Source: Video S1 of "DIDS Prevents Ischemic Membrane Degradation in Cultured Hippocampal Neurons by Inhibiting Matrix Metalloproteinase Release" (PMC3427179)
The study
The authors expose HT22 cells, a mouse hippocampal neuronal line, to an ischaemia-like solution (IS) or a cell-death-inducing drug, with or without DIDS, an anion channel blocker. They examine cell attachment, plasma membrane integrity and matrix-digesting enzymes (matrix metalloproteinases).

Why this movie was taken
It is the untreated control of a set of three time-lapse movies; the others show IS alone and IS plus DIDS. Here the cells are in normal growth medium, at 37°C with 21% O2 and 5% CO2, on a glass-bottom plate. Single panel, label-free differential interference contrast (DIC) on a spinning disk confocal microscope, so grey levels show cell outlines and no marker is present. The objective was 10x or 20x air; the caption does not say which. One frame every 5 min, played at 10 frames/s. The caption says 24 h; the printed red clock runs from 0 to about 22 h 20 min. Scale bar 180 µm.

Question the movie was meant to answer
What do the shape, processes and attachment of these cells look like over about a day in normal medium, as a baseline for the treated cultures?

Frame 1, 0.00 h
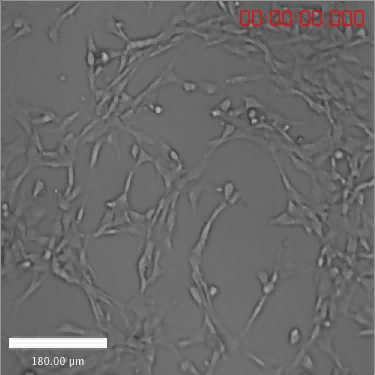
HT22 cells are an immortalised mouse hippocampal line that keeps dividing in growth medium, so this is a migrating, proliferating population rather than a network of mature neurons. As in other adherent cells, integrins grip the matrix on the glass and couple it to actin, and that traction lets each cell stay spread, extend processes and crawl. A cell rounds up when this grip is released, reversibly for mitosis or permanently when it dies. Matrix metalloproteinases can cut the matrix side of the link, which is why the study follows attachment alongside membrane integrity. This untreated culture should show how much rounding, movement and loss is normal.

At the start the cells are well attached and polarised. Most are slender spindles, many several tens of micrometres long, drawn out at both ends, and some have three or more processes. They align side by side and end to end into strands that bridge cell-free glass, while the right side is already crowded. The open spaces probably reflect uneven seeding and cells' preference for contact with neighbours, and leave room for spreading. A minority are rounded and highly refractile, singly or in small clusters; without a marker, one frame cannot separate dividing cells from loosely attached or dying ones.

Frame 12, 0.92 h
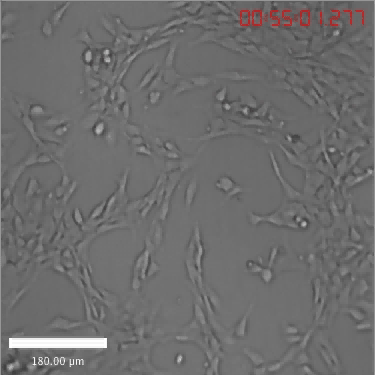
The culture is mainly redistributing its adhesions: cells release one hold, pull on another and re-extend, so strands break and re-form within minutes while most cells stay spread. In the central gap, the long strand parted from the cell cluster at its upper end within the first 10 min and its free end drew back, consistent with adhesions failing under actomyosin tension. The neighbouring cell group lost its long tail equally fast. Slower crawling then realigned the strands on the left.

Rounding looks largely mitotic. Near the right edge of the central gap, a cell that rounded by about 0.6 h has become a tight pair by 0.92 h, and a bright cell at upper left became a doublet by about 0.3 h; both are probably divisions, though without a DNA marker blebbing death remains possible. A spindle at left rounded only in the last 10 min, so its fate is open. A round cell beside the central strand lost its distinct outline, probably by flattening into it.

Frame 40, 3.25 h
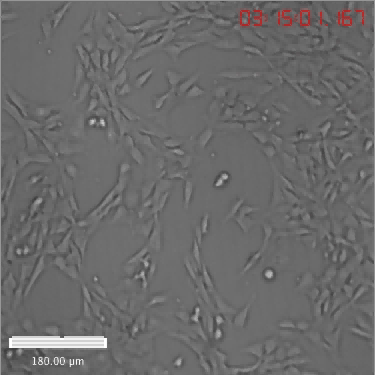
The culture is cycling as well as crawling: several cells round up, become pairs and spread again, which strengthens the mitotic reading of most rounding. In the central gap, a spread cell pulled in its processes between 1.67 and 2.08 h, stayed spherical, and became a doublet after 2.83 h. The bright cell at upper left also became a pair in that last interval, and two cells at the lower end of the central strand went from rounded to paired. The earlier upper-left doublet dimmed as its area filled with flat spindles, so its daughters probably rebuilt their adhesions within about two hours.

Not all rounding is resolved. The branched cell lower in the gap lost its processes by about 2.08 h and remains a single sphere, either in prolonged mitosis or failing to reattach. A bright, irregular cluster left of the central strand, new since 2.83 h, could be dividing or blebbing. Elsewhere the tailed group broke up into separate spindles, so crawling continues without general detachment.

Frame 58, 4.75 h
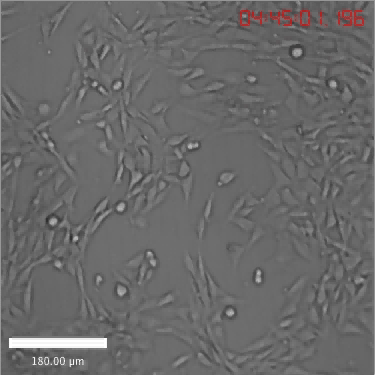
Mitotic entry continues, and the daughters regain their grip. At the upper edge of the central gap, a spindle rounded by about 4.0 h and was a pair by 4.42 h. In the bridge left of the central strand, a cell rounded between 4.25 and 4.50 h and was paired by 4.75 h; the bridge parted as it rounded, suggesting that dismantling one cell's adhesions can break a shared strand. The upper-left pair flattened within about 1.5 h, and the unresolved cluster settled into spindles by 4.25 h, favouring division over death. The lone sphere in the lower gap became a pair by about 3.6 h, after more than an hour and a half as a sphere, so slow mitosis now fits best, though its halves have not respread.

The central-gap doublet probably failed to divide. It kept two similar lobes for only about half an hour, merged back into one sphere by 3.75 h, and is now a single spreading cell. Furrow regression would explain this and would leave one binucleate cell, but DIC cannot show the nuclei, and blebbing is not excluded. The small body at its side was already there before the lobes formed, so it is a bleb or fragment rather than a daughter. Several newly rounded cells remain unresolved, but most neighbours stay spread.

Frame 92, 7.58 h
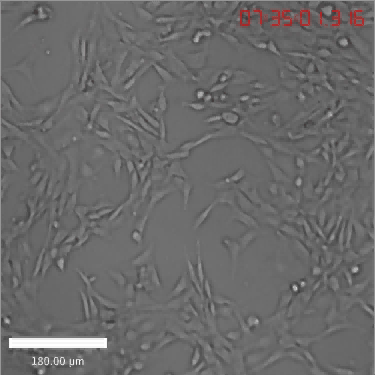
The culture keeps dividing and reorganising its contacts, and most rounded cells regain their grip. Beside the lower-left opening, a cell was spherical by 5.08 h, a pair by 5.42 h and lost among flat spindles by 6.17 h. The single sphere left of the central strand paired by 5.00 h and had flattened by about 5.6 h, so division and respreading often take only about an hour or two. The central-gap cell with the bleb also recovered as a spindle by 5.00 h.

Between 5.67 and 6.17 h, the spindle bundle above the lower-left opening parted from the network above it, probably because its end adhesions failed under traction; its cells stayed elongated.

The lower-gap pair shows that a cell can go without a firm grip for hours and still recover. It stayed tight and unspread for over three hours, then slid about 80 µm across bare glass between 6.83 and 7.33 h, so it was probably barely anchored. Where it met other cells at the gap's lower edge it lost its domed shape, and by 7.58 h it was flattening, which argues against death. Contact with neighbours or a better patch of matrix may have let adhesions form.

Above the central gap, neighbours rounded close together. One gave a clean pair by 6.67 h; another broke into three or four lobes at 6.83 h, which could be an abnormal division or blebbing.

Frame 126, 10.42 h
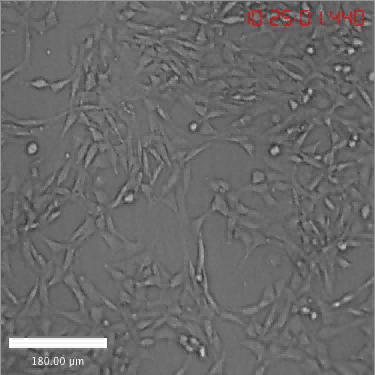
Division is still the main cause of rounding here, and daughters usually regain their grip within an hour or two. In the upper-left opening, a cell was spherical by 8.50 h, a pair by 9.50 h, and two spread daughters, still in contact, by 10.42 h. The large oval cell above the central gap paired by 8.08 h and was already elongating by 8.50 h. The small round bodies beside it gave way to spindles by 8.08 h, so clustered division now fits better than blebbing death. In a larger group above them, cells rounded one after another from about 8.0 h and split between 8.33 and about 9.1 h; they too gave way to spindles by 10.42 h.

The pair that had slid to the lower edge of the central gap completed its recovery, becoming two separate, spread cells by about 8.4 h. A pair left round for hours can therefore still be alive and able to grip.

The separated spindle bundle by the lower-left opening reconnected with the network above by about 8.50 h, and spindles now nearly span the central gap, so broken contacts are remade, probably by protrusion and new integrin adhesions. Several spheres and a lower cluster remain unresolved, but there is no general detachment.

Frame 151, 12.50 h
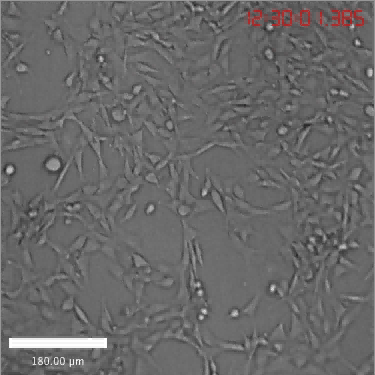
Division continues, and this interval shows its sequence clearly: a cell rounds, splits, then its daughters rebuild adhesions. The sphere near the left strand was a pair by 10.75 h and had merged with the strand's spindles by 11.83 h. A sphere nearby at 10.75 h gave two aligned daughters by 11.08 h, already elongating by 11.50 h. A third, against the strand, rounded by 11.08 h, paired by 11.50 h and flattened by 12.16 h. Right of the central gap, another cell went from partly rounded to sphere to pair within 40 min. Such speed fits adhesions that are loosened for mitosis and quickly reassembled.

The upper-left daughters separated by 11.08 h, and the unresolved lower cluster has given way to spindles, favouring division over death.

One unusually large, very flat cell drew in and rounded between 11.83 and 12.00 h and remains a sphere about 24 µm across, against 14 to 18 µm for ordinary spheres here; it may be a polyploid cell in mitosis, though swelling is possible. Small round bodies in the crowded right side are also unresolved.

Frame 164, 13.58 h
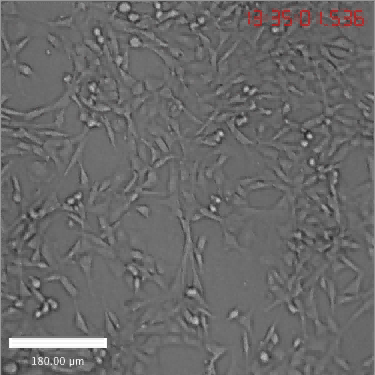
The unusually large sphere attempted a multipolar division and ended as two unequal cells, so polyploid mitosis now fits better than swelling. It pinched into two lobes at 12.58 h and about four by 12.66 h, but by 12.83 h only one large body and a smaller one remained, and both had spread by 13.25 h, the larger as a very flat, broad cell. The likeliest cause is extra centrosomes building a multipolar spindle, with some furrows regressing so that the larger product is multinucleate; DIC cannot show the nuclei. In other work, tetraploid mouse cells do enter multipolar mitosis (PMC3208627). Both products regained their grip within an hour.

Ordinary divisions are frequent. Left of the central strand, a spread cell rounded by 12.66 h, paired by 12.83 h and was flattening by 13.58 h. At lower left, two neighbouring spheres gave four bodies by 13.25 h. A spindle at the upper edge of the central gap rounded after 13.00 h and is now a pair.

Not every rounding ends in a split. A small cell alone left of the central strand stayed compact from the start of this interval, then flattened into one polygonal cell by 13.58 h with no pair seen, so it may simply have lost and remade its hold. The small round bodies in the crowded right side have mostly given way to spindles, favouring clustered division over death.

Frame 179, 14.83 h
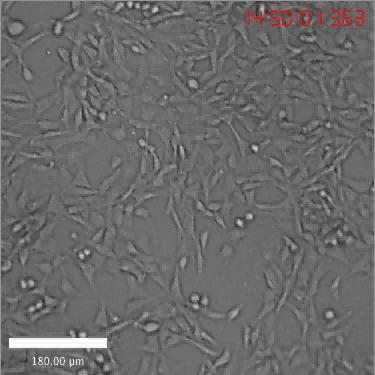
The culture is still dividing, and daughters regain their grip at different speeds. In the crowded upper middle, a cell was spherical by 13.92 h, a pair by 14.00 h and already elongating by 14.66 h. At the upper edge of the central gap, the pair stayed rounded until at least 14.08 h, when a flat spindle touching it rounded within about 5 min. That new sphere had probably split by 14.33 h, and by 14.6 to 14.8 h most of the group was spreading, so two divisions overlapped there. Beside them, another cell was a sphere at 14.66 h and is now a pair, as expected when anaphase and furrowing take only minutes. Left of the central gap, a cell rounded by 14.16 h has also paired.

The central strand has loosened into separate spindles and its long lower link is lost, probably because crawling and traction outpaced the renewal of its contacts.

Three rounded bodies at the strand's lower end grew from an earlier pair joined by another body, so a pair beside a third cell is more likely than a multipolar division. In the upper-left opening, a very broad, flat cell contracted after 14.42 h into a rounded body about 25 µm across, possibly another polyploid cell. A cluster in the crowded right side is also unresolved.

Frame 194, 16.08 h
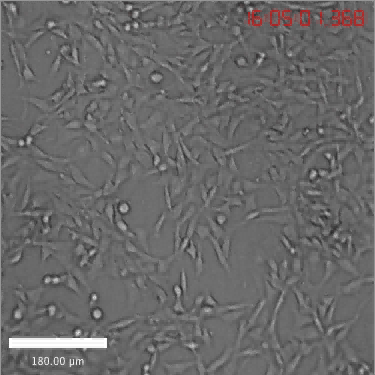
Daughters of a single division can regain their grip at quite different rates. Right of the central gap, the earlier pair moved about 45 µm apart by 15.66 h; one daughter is now a spindle, while its sister is still round. Local matrix contact or the timing of integrin reactivation may explain this.

Most divisions remain fast. In the former central strand, a cell was oval at 15.00 h, spherical by 15.25 h, a pair by 15.50 h and elongating spindles by 16.08 h. Near its lower end, another went from sphere at 15.50 h to pair at 15.66 h and is already lengthening. The neighbouring three bodies have largely respread, favouring division over death.

The large upper-left sphere broke into several bodies near 15.66 h and then flattened, probably another abnormal division, though the number of daughters is unclear.

A lower-left spindle rounded after 15.83 h beside a smaller round body, which could be a fragment or a separate cell. Nearby rounded clusters remain slow to spread, so weak attachment is possible there.

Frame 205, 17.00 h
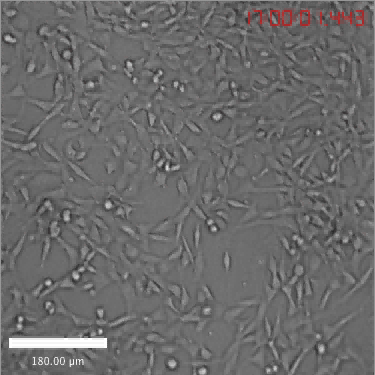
Neighbouring cells in this growing culture divide independently, each dropping and rebuilding its own adhesions. At the left edge of the central gap, a sphere split into a pair by 16.25 h, flattened from 16.50 h and had extended processes by 17.00 h. The spindle touching it rounded in the same first 10 min but is still a sphere, perhaps held longer before anaphase.

At the edge of the gap, two cells were spheres by 16.41 h and pairs by 16.83 h. The lower-left sphere also paired by 16.25 h, and its daughters regrip unequally: one had flattened by about 16.83 h while its sister is still round. The round body beyond them is a neighbour present before that split. The smaller body beside the pair flattened by about 16.66 h, favouring a living cell over a fragment.

In the upper middle, a sphere gave an ordinary pair by 16.42 h; a small round body beside it was there before the split, so the apparent column of three is not a multipolar division.

One spindle became stranded in the gap as its link to its neighbours was lost. Between 16.83 and 16.92 h its near end let go and it recoiled toward its far end as a short oval, then was a spindle again within 5 min. The far end evidently held, so a cell can stay attached without contact with others, and a brief rounding need not mean mitosis.

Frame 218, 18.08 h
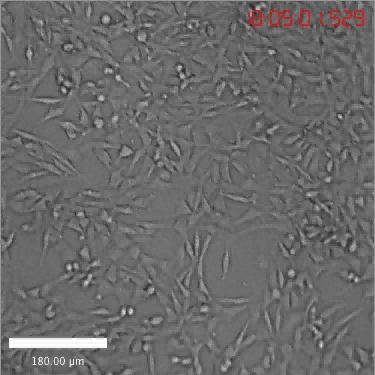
The culture is still cycling, and daughters continue to rebuild their adhesions. The sphere at the left edge of the central gap divided late: it stayed rounded until about 17.75 h, some hour and a half after rounding, and was a pair by 17.92 h. By 18.08 h one daughter had flattened while the other was still compact, so a long mitosis, not death, explains the delay, and sisters again regrip at different rates. The pair at the gap's edge and the packed round bodies at the old strand have also given way to spindles. At lower left, another cell was spherical at 17.75 h and a pair by 17.91 h, a fast furrowing step.

Near the left side, a sphere at 17.50 h became a pair by 17.83 h while the cell below it rounded, so the tight group there is best read as neighbours dividing in succession. A large lower-right sphere has been replaced by a column of bodies; division beside bodies already touching it is likely, though blebbing is not excluded.

Spindles realigned into a parallel fan at left and a new strand beside the gap, probably by crawling and contact guidance. The lone spindle barely moved but stayed elongated, so its attachment holds.

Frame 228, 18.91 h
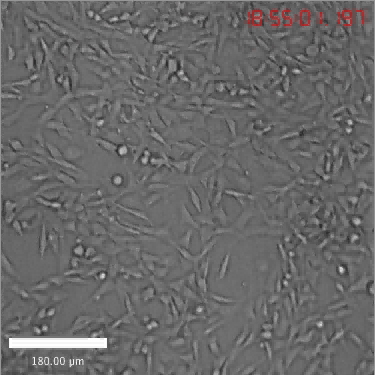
Cells here are loosening their hold at different speeds. Beside the fan at left, a flat, spread cell became a sphere about 15 µm across between 18.50 and 18.66 h and is still round, probably in mitosis. Its polygonal neighbour contracted more gradually from about 18.50 h and is round only now. Such differences could reflect how much contractile tension and old adhesion each cell must overcome; retraction fibres, which often tether mitotic cells, are not resolved here.

Divisions continue above them, where a sphere paired by 18.25 h and started flattening within minutes, although one body remains compact. At lower left, an oval cell rounded by 18.25 h and was a pair by 18.67 h. Of the packed bodies near the left side, most have spread or are lengthening and one stays compact, favouring division over death. The lower-right column has mostly dispersed, leaving a round cell of uncertain fate.

The fan has loosened and the strand beside the gap has rearranged, but the lone spindle stays elongated, so general attachment holds.

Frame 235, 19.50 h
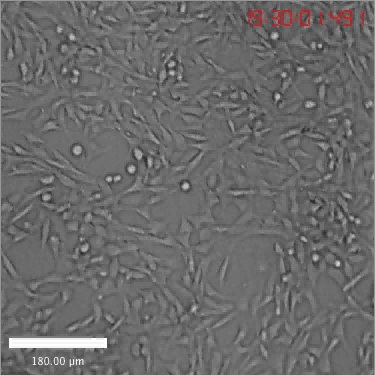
Mitotic entry continues beside the fan at left, where neighbouring cells give up their hold at very different speeds. A flat, barely visible cell in the opening drew in and thickened over roughly 25 min, becoming a sphere about 15 µm across by 19.33 h. A nearby spindle kept its pointed ends until 19.33 h and was spherical by 19.41 h, apparently pulled some 40 µm toward one end as the other let go. The flatter cell probably had more adhesions to dismantle before cortical actomyosin could round it. As these cells retracted, the glass between them was left bare.

The sphere at the lower edge of this opening became a pair by 19.08 h, and its daughters have moved apart but are still round; the other earlier sphere has not visibly split. In the upper middle, a large cell rounded by about 19.08 h and split into two daughters by 19.25 h. The other bodies packed against them were there before the split, so this looks like an ordinary division among crowded neighbours.

Two lower-left pairs have flattened, so daughters still regain their grip, and the lone spindle remains attached.

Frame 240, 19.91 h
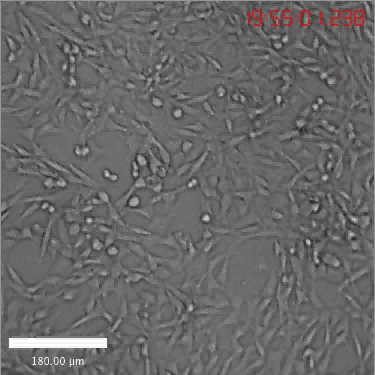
Mitosis is completing in several cells at once around the left opening and central gap, which confirms that much of the recent rounding was preparation for division. Three single spheres, one in the opening, one at its lower right edge and one at the upper edge of the gap, all became pairs between 19.58 and 19.66 h. The first had been fully round for only about 20 min. Its daughters turned roughly a quarter circle by 19.83 h, probably because so little adhesion holds them. All three pairs are still round, so furrowing is much faster than regripping.

New cells keep giving up their hold. Below the opening, a flat spindle thickened from 19.66 h, became pear-shaped and is now nearly spherical; another cell had rounded at the gap's right edge by 19.83 h.

In the upper middle, the several-bodied group has opened into elongated cells, favouring division over death. The lone spindle has broadened but remains attached.

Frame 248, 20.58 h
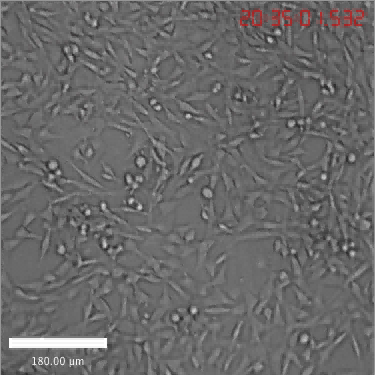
Daughters of the earlier divisions are regaining their grip at different speeds while neighbours release theirs. The pair in the left opening began flattening by about 20.25 h, some 35 min after furrowing, and is now low and spread. The pair that split at the opening's lower edge at 19.08 h took about an hour to start, and has become two tapered cells. The pair at its lower right edge, which split at the same time as the one in the opening, is still rounded. Regripping therefore seems to depend on the cell or its local surface more than on time since division.

New divisions complete quickly. In the upper middle, two spheres became pairs by 20.16 and 20.25 h; the first pair is already elongating, while the second is still round. The sphere at the central gap's right edge also paired by 20.16 h. At the opening's right edge, a polygonal cell rounded by about 20.1 h and was a pair by 20.25 h, so it was probably already well into mitosis as it let go. The sphere below the opening split only after 20.50 h.

A spindle in the left fan thickened by 20.33 h and was spherical by 20.50 h, probably entering mitosis. Two rounded cells at lower centre are unresolved, but most cells stay attached.

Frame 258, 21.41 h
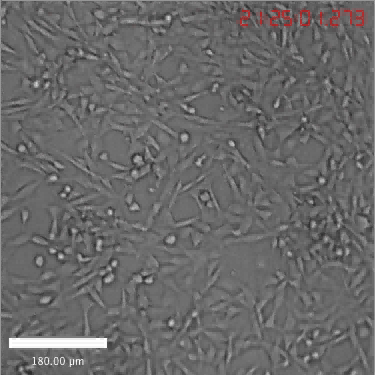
The culture is still dividing, and a cell can abandon its spread shape in minutes. Left of the central gap, a polygonal cell kept its corners until 21.25 h and was round, about 15 µm across, by 21.41 h. In other cultured cells, CDK1 drives loss of the integrin activator kindlin at mitotic entry, so focal adhesions are taken apart (PMC9106588), while RhoA-driven actomyosin stiffens the cortex (PMC3763371); both probably act here. Interphase cells losing part of their adhesion can round by a similar path (PMC10165398), so shape alone does not prove mitosis.

Earlier spheres are completing division. The cell that had rounded in the fan by 20.50 h split by 20.83 h, which supports mitosis as its reason for letting go, and a sphere in the upper part of the central gap paired by about the same time. Below the fan, another cell rounded by 20.75 h and split at about 21.0 h. The lower-left sphere also paired by 21.00 h.

Regripping remains slower: the pair below the left opening stayed round until about 21.00 h and is now angular, as its daughters begin to spread. At lower centre, one rounded cell remains compact. The sphere at the opening's right edge still shows no clear split after about two and a half hours, a prolonged mitosis or a cell unable to regrip. Most neighbours remain elongated and attached.

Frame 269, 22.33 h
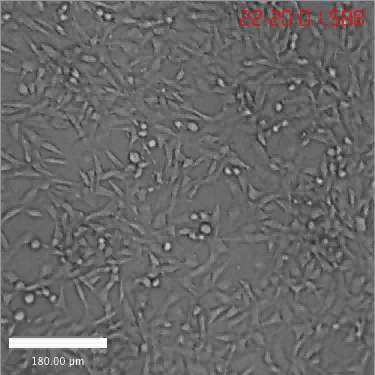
The culture ends as it began, attached, crawling and dividing, with no general detachment after more than 22 h. At the right of the central gap, a cell was spherical by 22.00 h and a pair by 22.33 h. At the upper right of the left opening, another was a sphere by 21.75 h and a pair by 22.00 h. Below that opening, the earlier angular pair has become spindles, while the lower-centre sphere paired by 21.83 h and its daughters remain round, so regripping still lags behind furrowing.

At the lower gap, three neighbours entered division in turn: two spheres split at about 22.00 and 22.08 h, and a third cell rounded between the two pairs by 22.17 h. The resulting cluster is therefore separate divisions rather than one abnormal one. One lower-left rounded cell lengthened into a spindle by 21.75 h without visibly splitting, so rounding need not be mitotic.

The sphere at the opening's right edge is still unsplit after more than three hours. It turned angular at about 21.6 h as if trying to spread, then rounded again; tiny bodies beside it could be blebs, so arrested mitosis and death both remain possible. Rounding in this baseline is therefore common but mostly reversible; persistent loss of grip would probably distinguish damage better than rounding alone.

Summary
HT22 cells stay on the glass by gripping matrix through integrins coupled to actin. They crawl by renewing those adhesions and probably loosen most of them to divide. At 0 h, slender spindles form strands around wide bare spaces. Within the first hour some strands part and recoil, as expected when adhesions fail under traction. By 8.50 h a separated bundle has reconnected, so broken contacts can be remade.

Division recurs throughout: a spread cell rounds in minutes to about half an hour, becomes a pair, and its daughters usually respread within about half an hour to two hours. A few take far longer. The lower-gap pair stayed round for over three hours, slid about 80 µm to neighbouring cells by 7.33 h, and had become two spread cells by about 8.4 h. A very large cell rounded by 12.00 h, split into about four lobes, then spread as two unequal cells by 13.25 h, probably after a multipolar division with partial furrow regression.

By 16.08 h, proliferation and crawling have turned the strands into a more continuous cell layer with smaller openings. Cells occupy roughly half the field at the start and most of it by 22.33 h, when the layer is still attached, with many rounded cells and pairs.

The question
In normal medium most cells stay spread, elongated and attached for about 22 h while they move and exchange contacts. Processes are repeatedly withdrawn and regrown, and rounding is common but mostly reversible, because rounded cells usually pair and respread. A few round briefly and respread with no visible split, as at 12.50–13.58 h and 16.92 h. The sequences at 10.42–12.50 h and 19.50–20.58 h show this best, and comparing 0 h with 22.33 h shows cover increasing without general detachment.

The movie answers clearly for shape, processes and overall attachment, but only partly for individual fates. One sphere at the left opening's right edge stays unsplit for more than three hours to the end, and could be arrested or dying. DIC without a death or membrane marker cannot establish integrity, and nothing here reports matrix metalloproteinase activity.

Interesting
1. Large cells attempt abnormal divisions. The clearest, at 12.50–13.25 h, was about 24 µm across when round, against 14–18 µm for ordinary cells, and a similar one broke up near 15.6 h. Extra centrosomes and a multinucleate product would fit, so the line may contain a polyploid subpopulation. Confidence is moderate for multipolar division and low for its cause. Live imaging of DNA and tubulin, centrosome staining and karyotyping would test it.

2. Sister cells can regrip at different rates. One daughter had spread while the other was still round right of the central gap at 16.08 h, at lower left by 16.83 h, and at the left edge of the gap at 18.08 h. Unequal inheritance of adhesion components or local matrix could explain this. Confidence is high for the difference in these pairs and low for the mechanism. Tracking many sisters with a paxillin reporter on uniform micropatterns would separate these causes.

3. Nearby cells sometimes divide close together. Three spheres became pairs between 19.58 and 19.66 h, and three lower-gap neighbours rounded in turn, two of them splitting, by 22.17 h. They may be related cells with similar cycle timing, but in a growing, crowded field such coincidences may also arise by chance. Confidence that they are linked is low. Lineage tracking with a FUCCI cell-cycle reporter, compared with randomised division times, would test it.

